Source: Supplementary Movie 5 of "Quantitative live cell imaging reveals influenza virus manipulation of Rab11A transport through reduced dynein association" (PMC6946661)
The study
The authors use dual-view light-sheet microscopy (diSPIM) to film and track, in 3D, Rab11A (a marker of recycling endosomes) and influenza viral ribonucleoproteins in human A549 lung epithelial cells, with cytoskeletal drugs or viral infection.

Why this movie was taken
It is the actin-depolymerised condition in a set with DMSO (control) and nocodazole (microtubule-depolymerising). An uninfected A549 cell stably expressing GFP-Rab11A (white/grey) was treated with latrunculin A (1 µM) and imaged 4 h later at 37 °C. Labels mark the nucleus, the cell body and the coverslip plane (white outline). Later frames add overlays: red spheres should be detected spots and coloured lines their tracks (only those > 2 µm shown); in Supplementary Movie 1 track colour runs from blue (early) to red (late), presumably the same here. The viewing angle differs between the first and last frames. Volumes are about 0.7 s apart; the printed clock reads 0 s in the first frame and 358.7 s in the last. Scale bar 5 µm.

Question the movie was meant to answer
Where are Rab11A puncta, and how do they move, in a cell treated to depolymerise actin?

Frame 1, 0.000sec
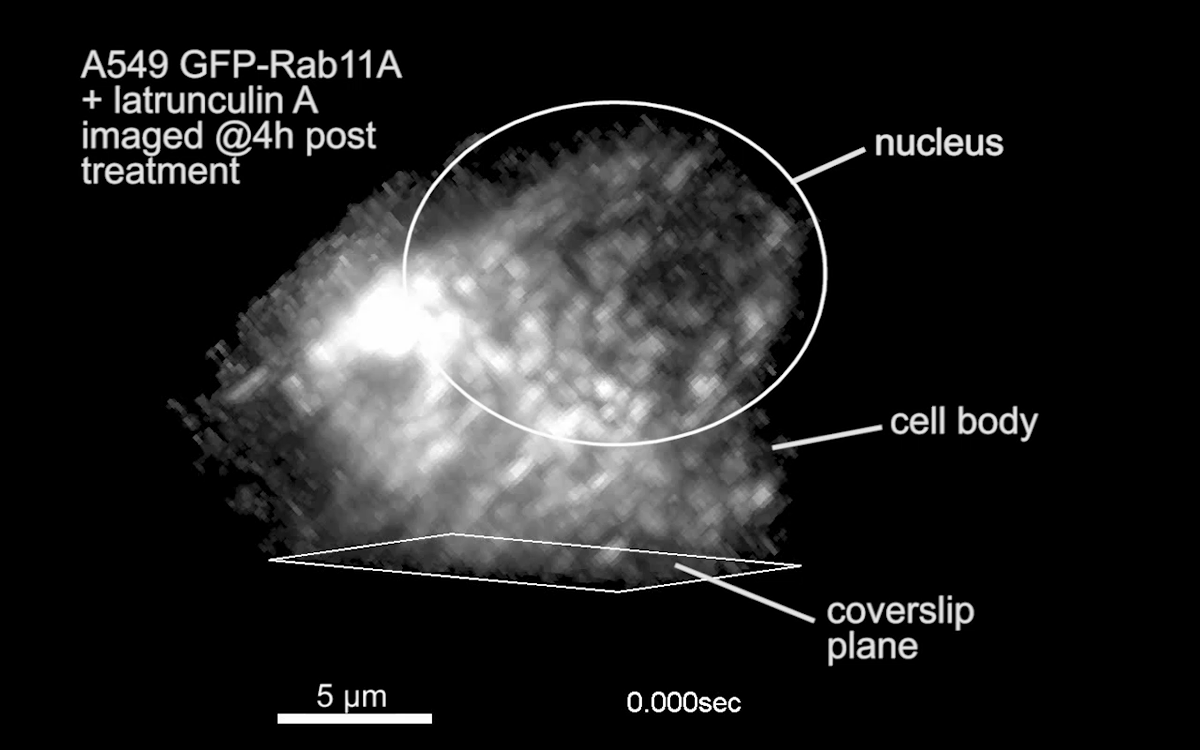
Rab11A is a small GTPase that, in its GTP-bound form, sits on recycling endosomes and recruits the adaptors that link these carriers to motors. In other work, dynein and kinesins carry them along microtubules between the cell surface and a recycling compartment near the centrosome, while myosin V acts on actin, mostly nearer the cortex. Influenza ribonucleoproteins exploit this pathway to reach the plasma membrane, but this cell is uninfected, so the GFP reports the host system alone. Latrunculin A sequesters actin monomers so that filaments disassemble; the test is whether endosomes keep their distribution and their movement without actin.

After 4 h in the drug, the cell holds its nucleus at one end, in a dome rising about 13–14 µm above the coverslip, and most of its Rab11A at the other. DMSO-treated cells in the same study are lower, about 8–9 µm, with Rab11A spread as a cap over their top, so this cell's shape is strongly altered. Lost cortical tension and lost actin compression of the nucleus are probable causes, though actin is not labelled. One intense Rab11A mass lies against the side of the nucleus, probably the pericentrosomal recycling compartment, and many separate puncta spread down toward the coverslip. The drawn nuclear outline is only a guide in this side-on view, so puncta inside it may lie in front of or behind the nucleus. A single volume cannot reveal movement.

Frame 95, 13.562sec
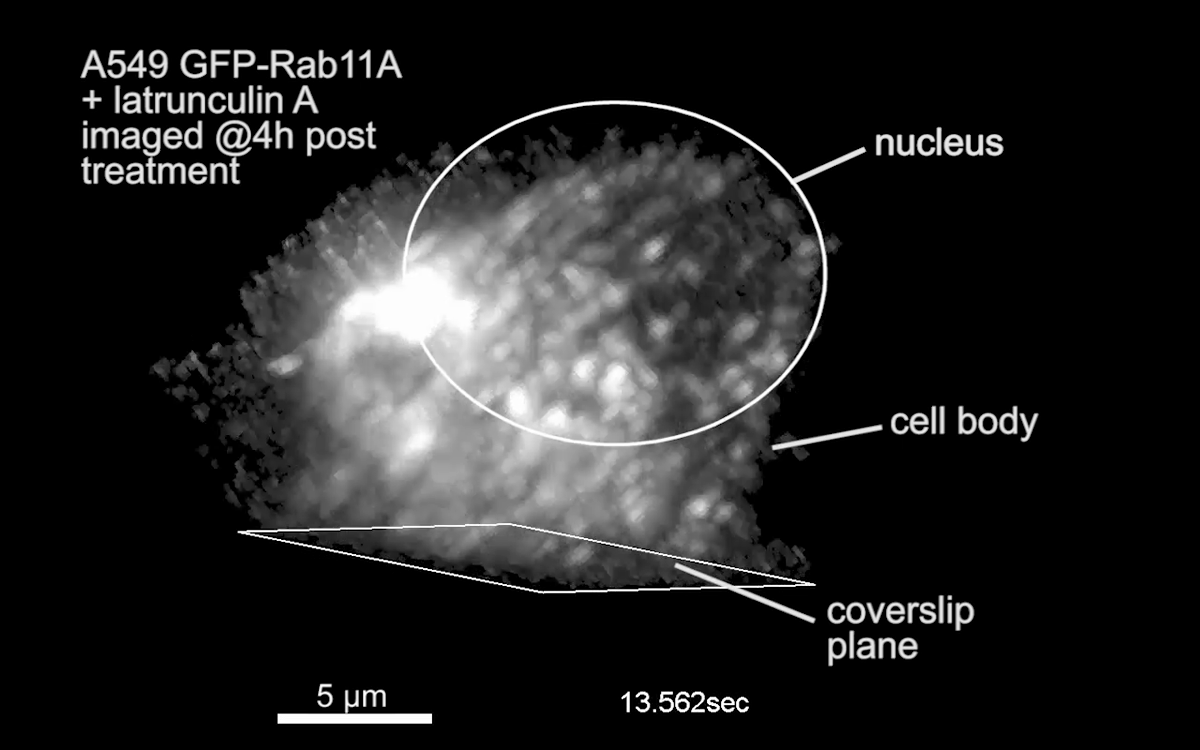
The cell keeps its Rab11A compartment gathered beside the nucleus over these 14 s, while the separate endosomes around it are already rearranging. Once the clock starts, the pattern of puncta changes more in about 5 s than it did over a similar turn of the view with the clock stopped, so part of the change belongs to the cell. Carriers of influenza ribonucleoproteins, which use the Rab11 pathway, move at about 1.5 µm/s along microtubules in other cells (PMC3120830), so a carrier could cross much of this cell in that time. A stable compartment can therefore coexist with rapid exchange of individual endosomes, although no single journey can be followed here.

Several bright, rounded puncta now stand out around the lower side of the nucleus and near the base of the cell. The viewpoint rotated as well, even while the clock stood at zero, so their particular new positions and rounder shapes cannot be read as transport, fusion or clustering. The narrower outline of the compartment is equally uncertain.

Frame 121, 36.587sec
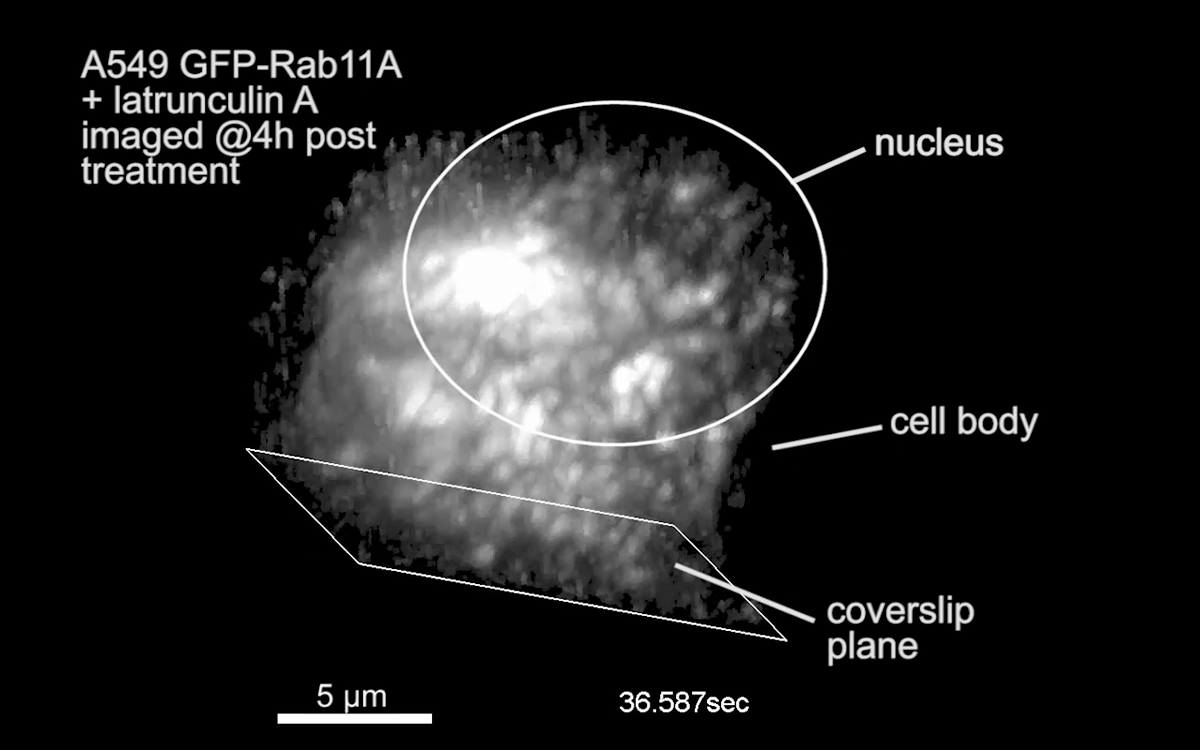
The endosomes around the nucleus are rearranging within seconds, while the main Rab11A compartment stays a single, intense mass. Two bright puncta near the lower nuclear edge keep their places between 13.6 and 16.1 s as a neighbouring pair changes its arrangement, and by 21 s another bright punctum stands out farther along that edge. Such differences between neighbours are hard to explain by the slow turning of the view alone, so the endosomes probably retain local mobility after the actin drug, through microtubule motors or passive jostling. No sustained directed run can be followed here.

The compartment's apparent shift across the nucleus is mostly rotation, since the coverslip outline turns too while the drawn nuclear outline stays fixed. By 36.6 s several puncta form a clump about 2 µm wide below the nuclear centre; they may be clustered endosomes or ones overlapping in depth.

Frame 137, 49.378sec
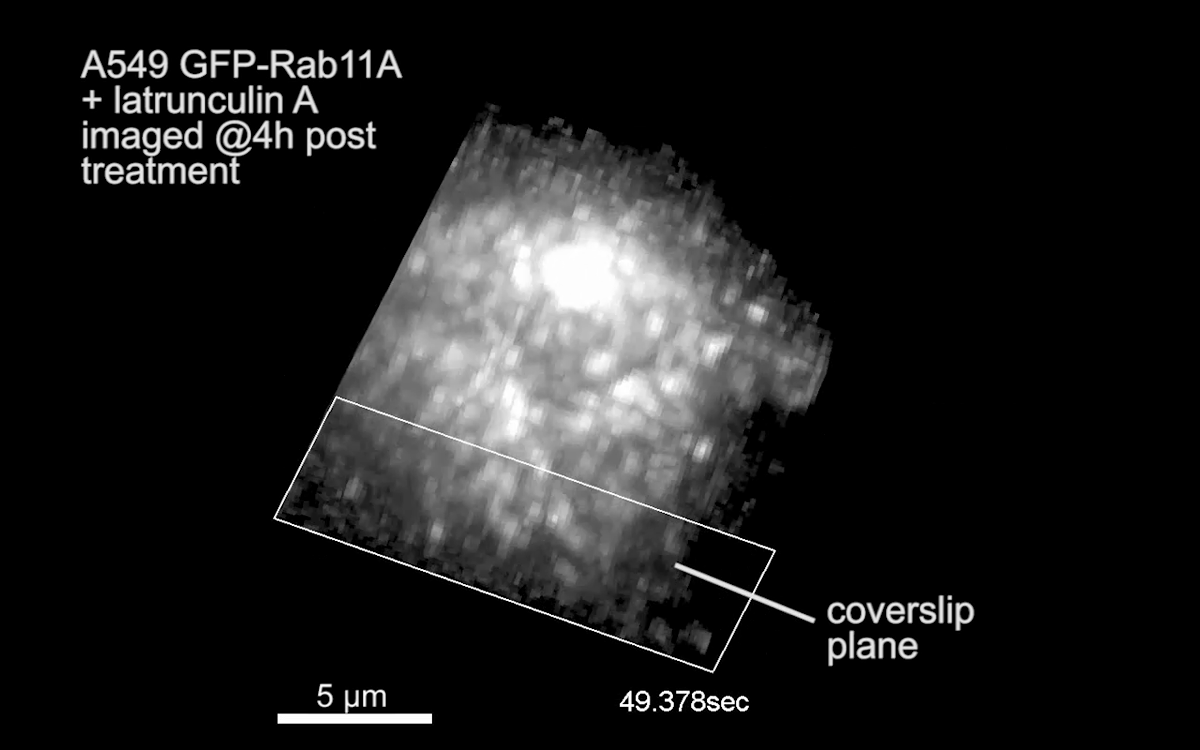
The endosomes that made up the bright clump below the nuclear centre separate between 36.6 and 39.1 s, leaving two or three distinct puncta while the view turns only a little. They were therefore probably a loose group of carriers rather than one large fused endosome, though changing overlap in depth could produce the same result. The main Rab11A compartment remains one compact mass throughout, so the cell still holds its central store together while the surrounding endosomes rearrange.

By 46.8–49.4 s, endosomes form a loose arc around a dimmer region beneath the compartment. That region is only a few micrometres across, smaller than a nucleus, so it is more likely a gap among endosomes. Their shared elongation probably reflects poorer resolution along one axis, so it is not evidence of tubules or microtubule tracks. Rotation is now too large to follow any directed run by eye.

The straight side now exposed shows that the imaged volume cuts through the cell, so the cell's full width is unknown, whereas its rounded top lies inside the volume.

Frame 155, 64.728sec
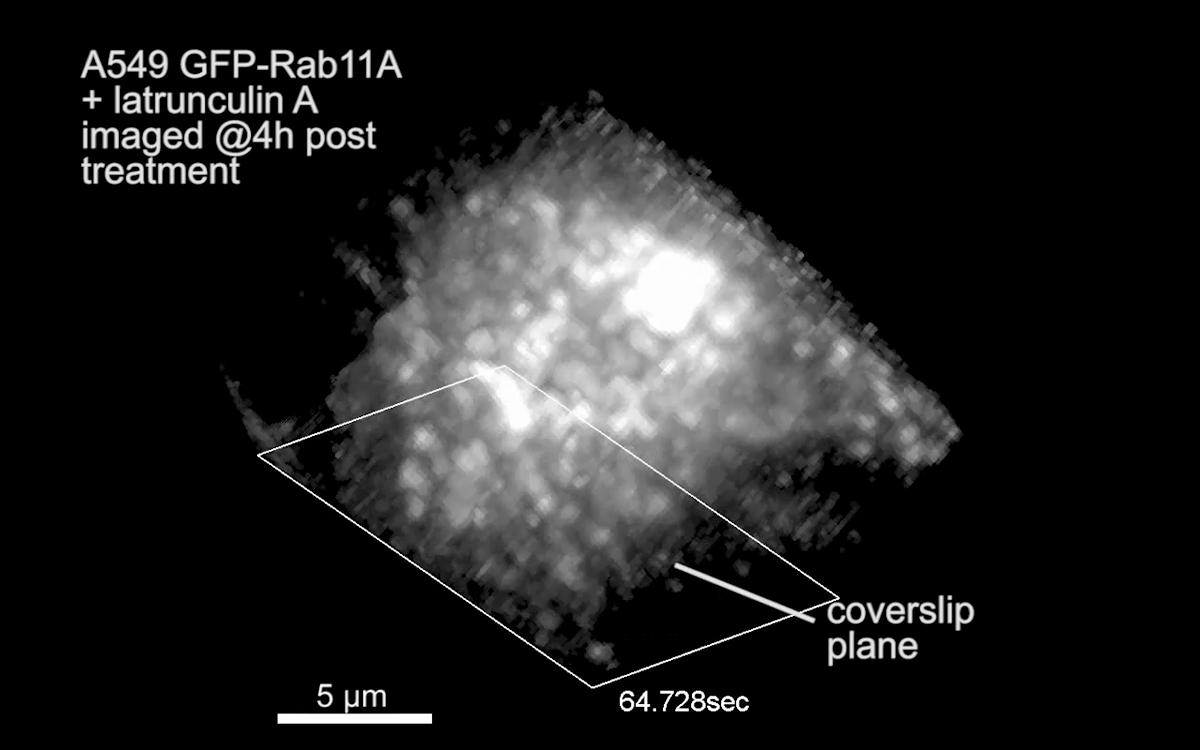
The cell keeps Rab11A endosomes far out in its cytoplasm as well as in the central compartment. A side lobe comes into view with discrete puncta along it and at its visible end, up to about 10 µm from the compartment in projection. Endosomes can therefore occupy peripheral cytoplasm after actin-depolymerising treatment, probably delivered along microtubules, although none is seen travelling there and some may predate the drug. The lobe's apparent lengthening follows the rotation and is not evidence of protrusion; it may be an arm left by retraction or a part cut by the volume edge.

Lower in the cell, a bright streak about 2 µm long persists from roughly 54 s, tilting with the view. It is more likely a stable group of endosomes than a carrier in transit, though a tubule is possible. Most other puncta now look round, supporting an optical cause for their earlier elongation.

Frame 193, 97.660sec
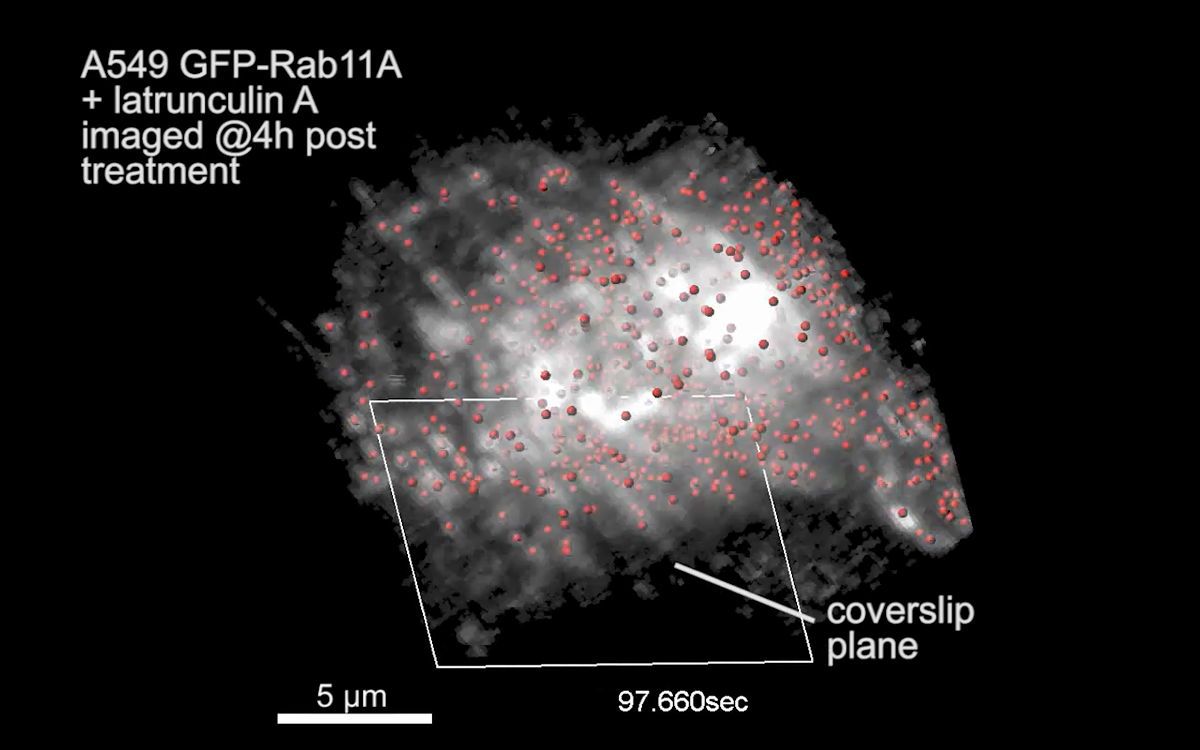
The cell holds its Rab11A endosomes in a scattered population around one compact compartment, and the detected spots now map how wide that scatter is. More than 300 can be distinguished through the cytoplasm, including the side lobe, so the treated cell has not collapsed its endosomes into a few large aggregates. They are densest in the cell body and sparser over the dome at the opposite end, which the turn suggests is the nuclear end labelled at the start. The count is only approximate: crowded endosomes in the compartment are poorly resolved as individuals, and some spots in dim areas may be weak carriers or noise. No tracks are drawn yet, so this shows distribution, not transport.

The bright streak low in the cell resolves between 70 and 88 s into a row of several puncta spanning about 4 µm, and the group remains bright to the end. This favours clustered endosomes over a single tubule, perhaps held together by tethering or shared microtubules. Rotation contributes to the apparent spreading. The lobe's straight outer edge suggests that the imaged volume cuts it, so its outermost endosomes may not be at the cell's true tip.

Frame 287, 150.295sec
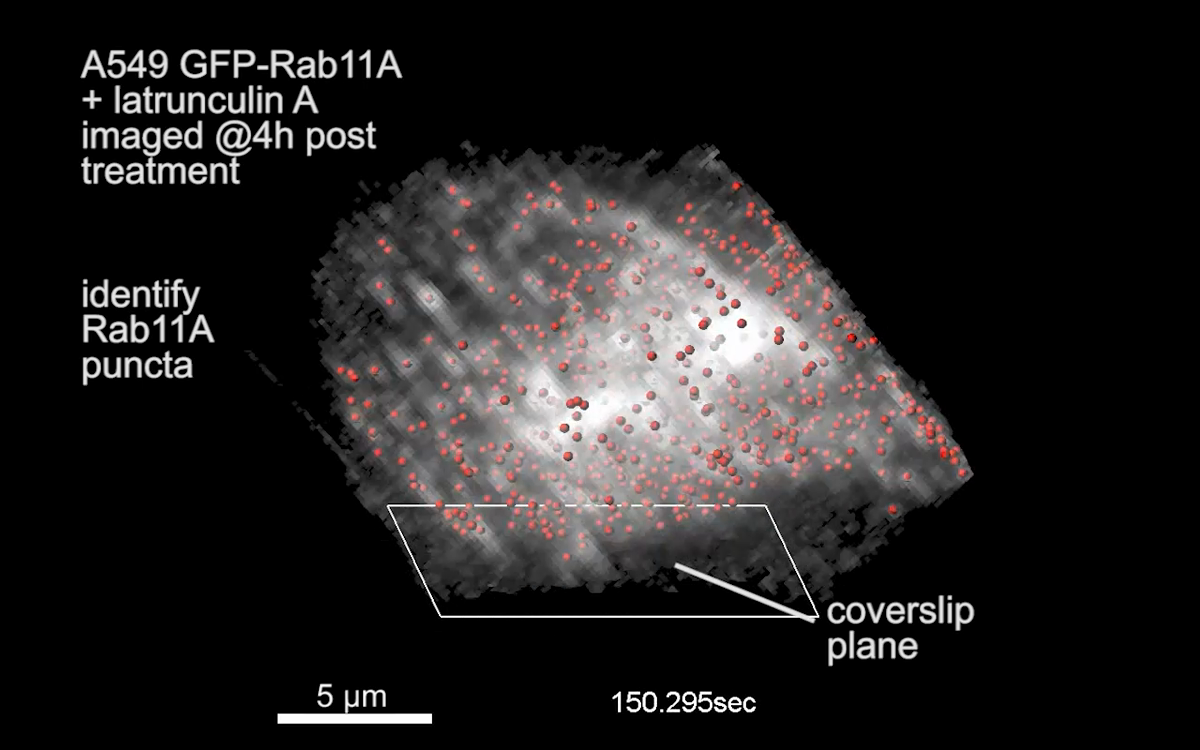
The cell keeps its Rab11A endosomes in the same broad arrangement for another 53 s: one dense compartment, a second bright group lower down, and hundreds of detected puncta through the cytoplasm. Neither centre disperses or absorbs the other. Beneath that stable layout the endosomes keep moving: the view turns slowly here, yet the fine pattern of puncta changes within about 3 s by more than such a turn would produce on its own. The lower group repeatedly changes outline, appearing compact, then partly divided near 133 s, then elongated again. This suggests a loosely held cluster whose members shift locally, perhaps tethered together or gathered on microtubules, though rotation and depth overlap contribute.

A stable pattern with mobile members could come from balanced inward and outward traffic. Individual carriers cannot be followed across these changing views, and no tracks are drawn yet. The parallel streaks around many puncta share one tilt that turns with the view, so they are probably axial blur rather than tubules. The side lobe now merges into a long straight flank, where the imaged volume cuts the cell.

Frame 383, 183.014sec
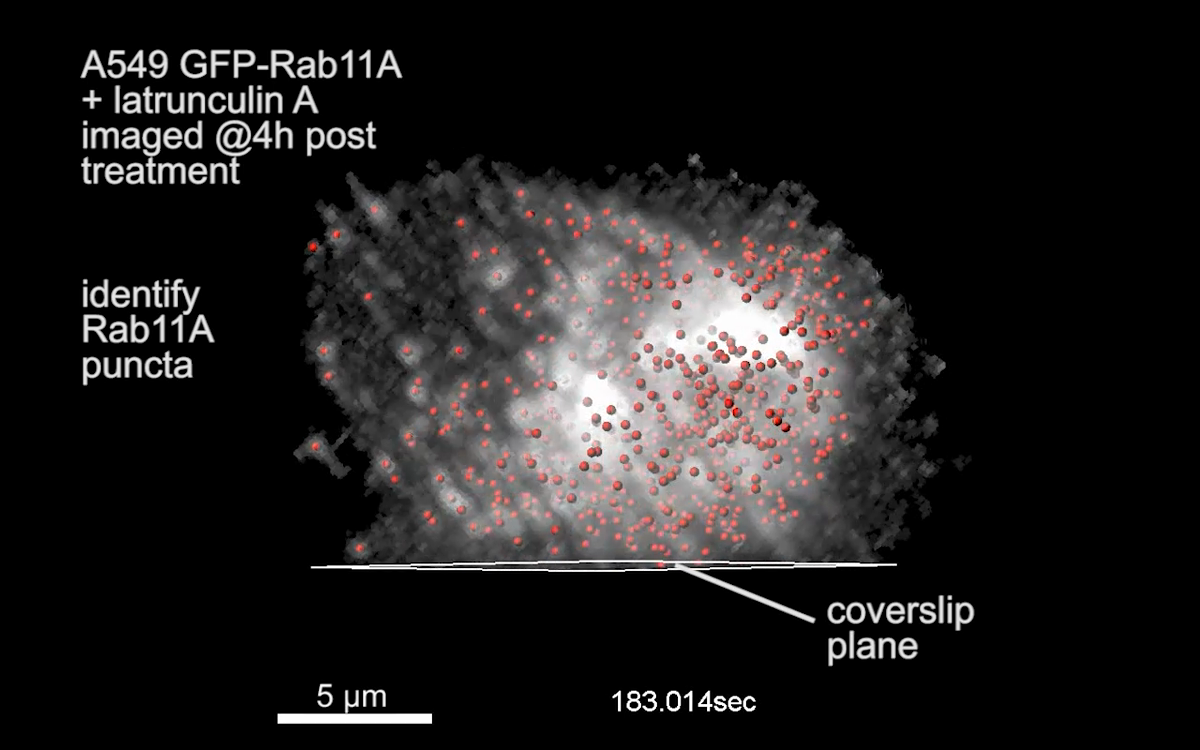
The cell keeps its two Rab11A concentrations distinct through this interval. Because the clock then holds at 183.0 s while the view turns, the same instant can be seen from several angles, and the two stay separate in each, so their separation is real in three dimensions. With the coverslip nearly edge-on, the main compartment sits roughly 7–8 µm above it and the second group about 5 µm above. Detected endosomes extend from close to the coverslip to near the cell's top, crowded on the side of the two concentrations and sparse across the opposite dome, probably the nuclear end labelled at the start. The cell therefore keeps nucleus and recycling system side by side, unlike the DMSO cells of the same study, where Rab11A caps the top. Microtubules could still maintain such an asymmetric array, though the movie labels neither filament.

Before the pause, the second group shifts outline again, consistent with loose local rearrangement, but overall distribution hardly changes. No tracks are drawn, so directed transport remains untested. The straight flank gives way to a rounded side during the frozen view, confirming that its shape change is not cellular.

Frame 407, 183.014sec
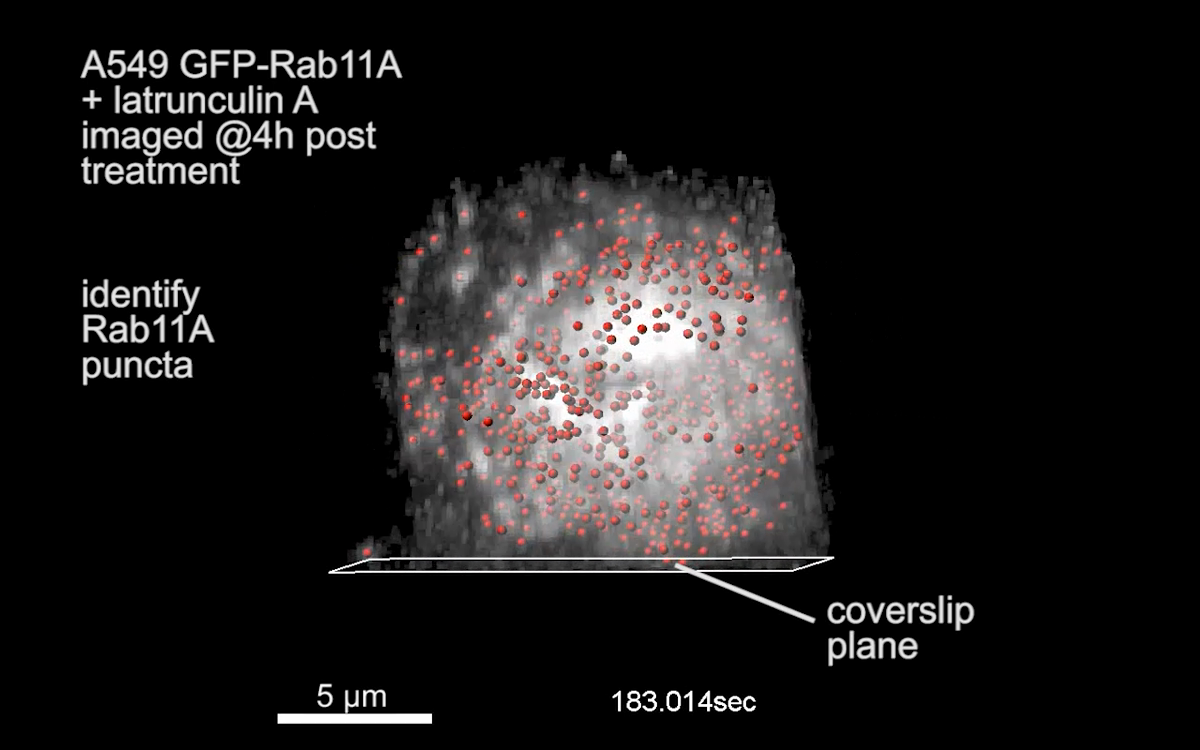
No cell time passes here: the clock holds at 183.0 s, so the detected endosomes form one frozen arrangement seen from changing sides, and none of their apparent movement is transport. The turn does show that the cell distributes Rab11A carriers through its full depth. Detections nearer the viewer sweep across those behind them, and the crowd that seemed to hang beneath the main compartment separates from it, coming to overlie the second bright group instead. That crowd is therefore not a layer of endosomes directly below the compartment.

The two Rab11A concentrations keep their different heights, about 7 and 5 µm above the coverslip, and remain distinguishable even as they draw closer in projection. A microtubule array could probably support this three-dimensional layout without actin, but a still instant cannot test that. Few detections cover the brightest part of the compartment, where crowded carriers are probably undercounted.

